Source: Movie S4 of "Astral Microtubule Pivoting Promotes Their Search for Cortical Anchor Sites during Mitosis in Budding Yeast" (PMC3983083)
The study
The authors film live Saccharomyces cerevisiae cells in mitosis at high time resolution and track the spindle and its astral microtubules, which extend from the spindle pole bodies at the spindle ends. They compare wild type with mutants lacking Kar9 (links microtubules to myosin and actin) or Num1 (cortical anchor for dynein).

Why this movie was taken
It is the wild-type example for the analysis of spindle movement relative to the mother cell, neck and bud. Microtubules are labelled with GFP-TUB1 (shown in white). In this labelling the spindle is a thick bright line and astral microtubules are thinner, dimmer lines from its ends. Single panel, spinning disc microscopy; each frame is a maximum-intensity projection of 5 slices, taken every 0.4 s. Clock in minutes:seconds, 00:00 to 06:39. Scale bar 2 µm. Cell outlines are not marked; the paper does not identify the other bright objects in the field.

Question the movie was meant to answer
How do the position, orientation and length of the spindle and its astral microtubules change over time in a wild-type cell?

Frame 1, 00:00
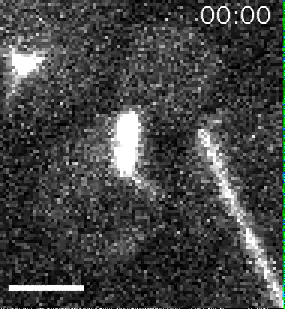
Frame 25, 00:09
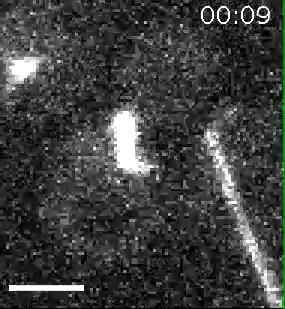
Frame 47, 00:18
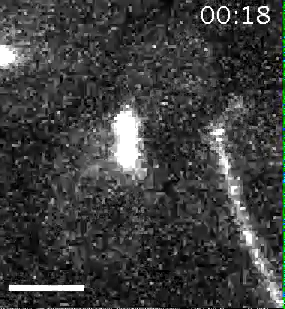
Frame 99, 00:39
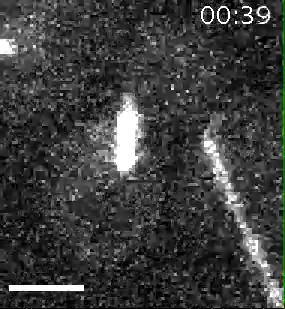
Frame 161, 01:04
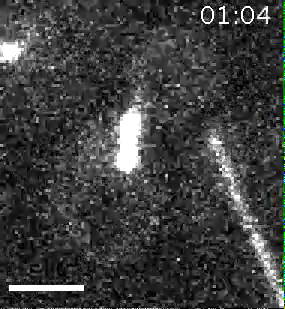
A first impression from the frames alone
Astral microtubules pivot about the spindle pole through large angles within seconds, and the pivoting quietens once a microtubule lies along the cortex. Seen: the mother-side microtubule swings from nearly axial to nearly perpendicular between about 3 and 6 s. The bud-side one bends sideways at 0:48, points into the bud at 0:56-1:08, crosses toward the far side by 1:20, has swung to the near flank by 1:29, and from about 1:38 keeps a steady direction. Similar swings recur at 3:24-3:35 at the leading pole and at 5:15-5:36 at the trailing pole. During most of them the spindle hardly turns, so the microtubule rotates at its base. Inference: pivoting, perhaps thermal or actin-driven, could let a short microtubule explore much cortex without needing growth and shrinkage for each new direction. The drop in angular motion would mark capture. This may be a search mode distinct from dynamic instability alone.

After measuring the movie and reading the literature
Swinging microtubule stills once along bud edge
In two of two wild-type yeast cells filmed, short microtubules swing through tens of degrees around the spindle end within seconds, as the source paper itself reports and measures; in one of the two the swinging nearly stops while the microtubule lies along the edge of the bud, for a reason not tested.

The first reader saw something real, and it is the subject of the paper. The mother-side astral microtubule swings from about 55 degrees to 27 and out to about 80 degrees from the spindle axis within 6 s, while the spindle barely turns. The daughter-side one goes from near axial at 0:55 to 44-68 degrees at 1:17-1:23 and back across the axis by 1:31. Contrast is more than twice that found where no microtubule is visible. Both wild-type cells filmed show pivoting (2 of 2).

Quietening is seen in one episode, in one of two wild-type cells. From 1:32 to 2:05 the angle stays within about 12 degrees; mean squared angular displacement at 4.8 s falls from 470 to 22 square degrees, and the drop survives nine tracker settings. Averaged haze reveals the bud, and the quiet microtubule runs about 0.1 um from its projected left edge. The spindle starts creeping in about then and makes most of its advance after 1:40.

The cause cannot be tested here: there are no cortical or motor markers, no drugs and no 3D data. The repeat test also went against a general rule. In Movie S1 the tip appears to reach the bud edge at 0-40 s, yet displacement stays at 105-182 square degrees, and no 33 s window is as quiet. Length rose too, 1.03 to 1.65 um, but S1 microtubules of 1.48-1.69 um still give 299-584, so length alone is unlikely. Passive confinement by the wall and capture by an anchor cannot be separated. Motion partly returns after 2:05.

Some supporting cases are weaker than stated. The 3:24-3:35 swing is largely spindle rotation; the 0:48 bend is a faint stub; the 5:15-5:36 swings are visible but untracked; and identity across the dim stretch at 1:12-1:25 is not proven.

Novelty is low. The paper's title, abstract and Figs 1, 2, 3 and 5 state, plot and explain pivoting as a search for cortical anchors, driven mainly by the Kar9 pathway in wild type, with kar9-delta and num1-delta compared. This movie's legend names pivoting, and a related review repeats the idea. Not found in the text or figures is the fall in angular motion along the cortex: Fig 4B begins at 1:37.8, inside the quiet phase, and Fig 4C plots distance, not angle. That residue is a corollary of the authors' model, resting on one episode. That pivoting speeds the search remains inference.

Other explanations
1. Length alone (5-10%). For: length rises 1.03 to 1.65 um. Against: length-matched S1 windows with medians of 1.48-1.69 um give MSAD 299-584 deg2 at 4.8 s, against 22 here; in the paper wild-type D is 27.3 deg2/s at 0.75-1.25 um and 28.4 at 1.25-1.75 um. A simulated walk at D=10 or more never stayed within 12.5 deg for 33 s, at D=6.2 in 0.3% of runs, at D=3 in 2.9%. In S1 longer microtubules (2.2-2.3 um) do move less, 105-182 deg2, so length contributes.

2. Passive confinement by neck and bud wall, no anchor (about 30%). For: the microtubule lies on the flank and cannot go further left. Against: it could swing right across a bud about 2.5 um wide and did not. Not separable from capture here.

3. Swap of microtubules (about 15% for the 1:25-1:30 step). For: dim or short at 1:12-1:25. Against: near-continuous ridge. A swap would still leave the quiet phase itself real.

4. Spindle rotation. Rejected for the tracked swings; largely correct for 3:24-3:35.

5. Noise or tracker smoothing. Rejected: contrast more than twice null and stable over 9 settings.

6. Thermal drive. Disfavoured for wild type by the paper; not tested here.

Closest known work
Nearest: PMC3983083 (opened; source paper). Same phenomenon, same movie, same search idea, MSAD and mutants. Left as new: only a free-against-cortical comparison of angular motion, in one episode.

PMC4127178 (opened, passages): review by the source paper's group of pivoting as search, including budding-yeast astral microtubules reaching cortical anchors. No quietening in the passages read.

PMC6754230 (opened, passages): treats quick, large-angle pivoting of yeast cytoplasmic microtubules as routine.

PMC4863148, PMC5461016 (abstract openings only): pivoting in kinetochore capture; different target.

PMC6533735 (abstract opening only): pivoting of fission yeast spindle microtubules into bundles.

PMC6080947 (abstract opening only): Num1-dependent dynein pulling by end capture or lateral sliding; a possible basis for lateral attachment, no angular data seen.

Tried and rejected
- Per-frame peak angle without continuity: only 17-25% of frames exceeded z=3. Replaced by a ridge track, checked against null contrast and over 9 settings.
- Spindle rotation, noise and repeated frames for the tracked swings: rejected.
- Length as sole cause: disfavoured.
- A general rule that cortical contact stops pivoting: not supported by S1.
- num1-delta S3: spindle-end detection jumps after about 4 min, so not used.
- Lower pole in this movie after 30 s: no clear microtubule ridge.

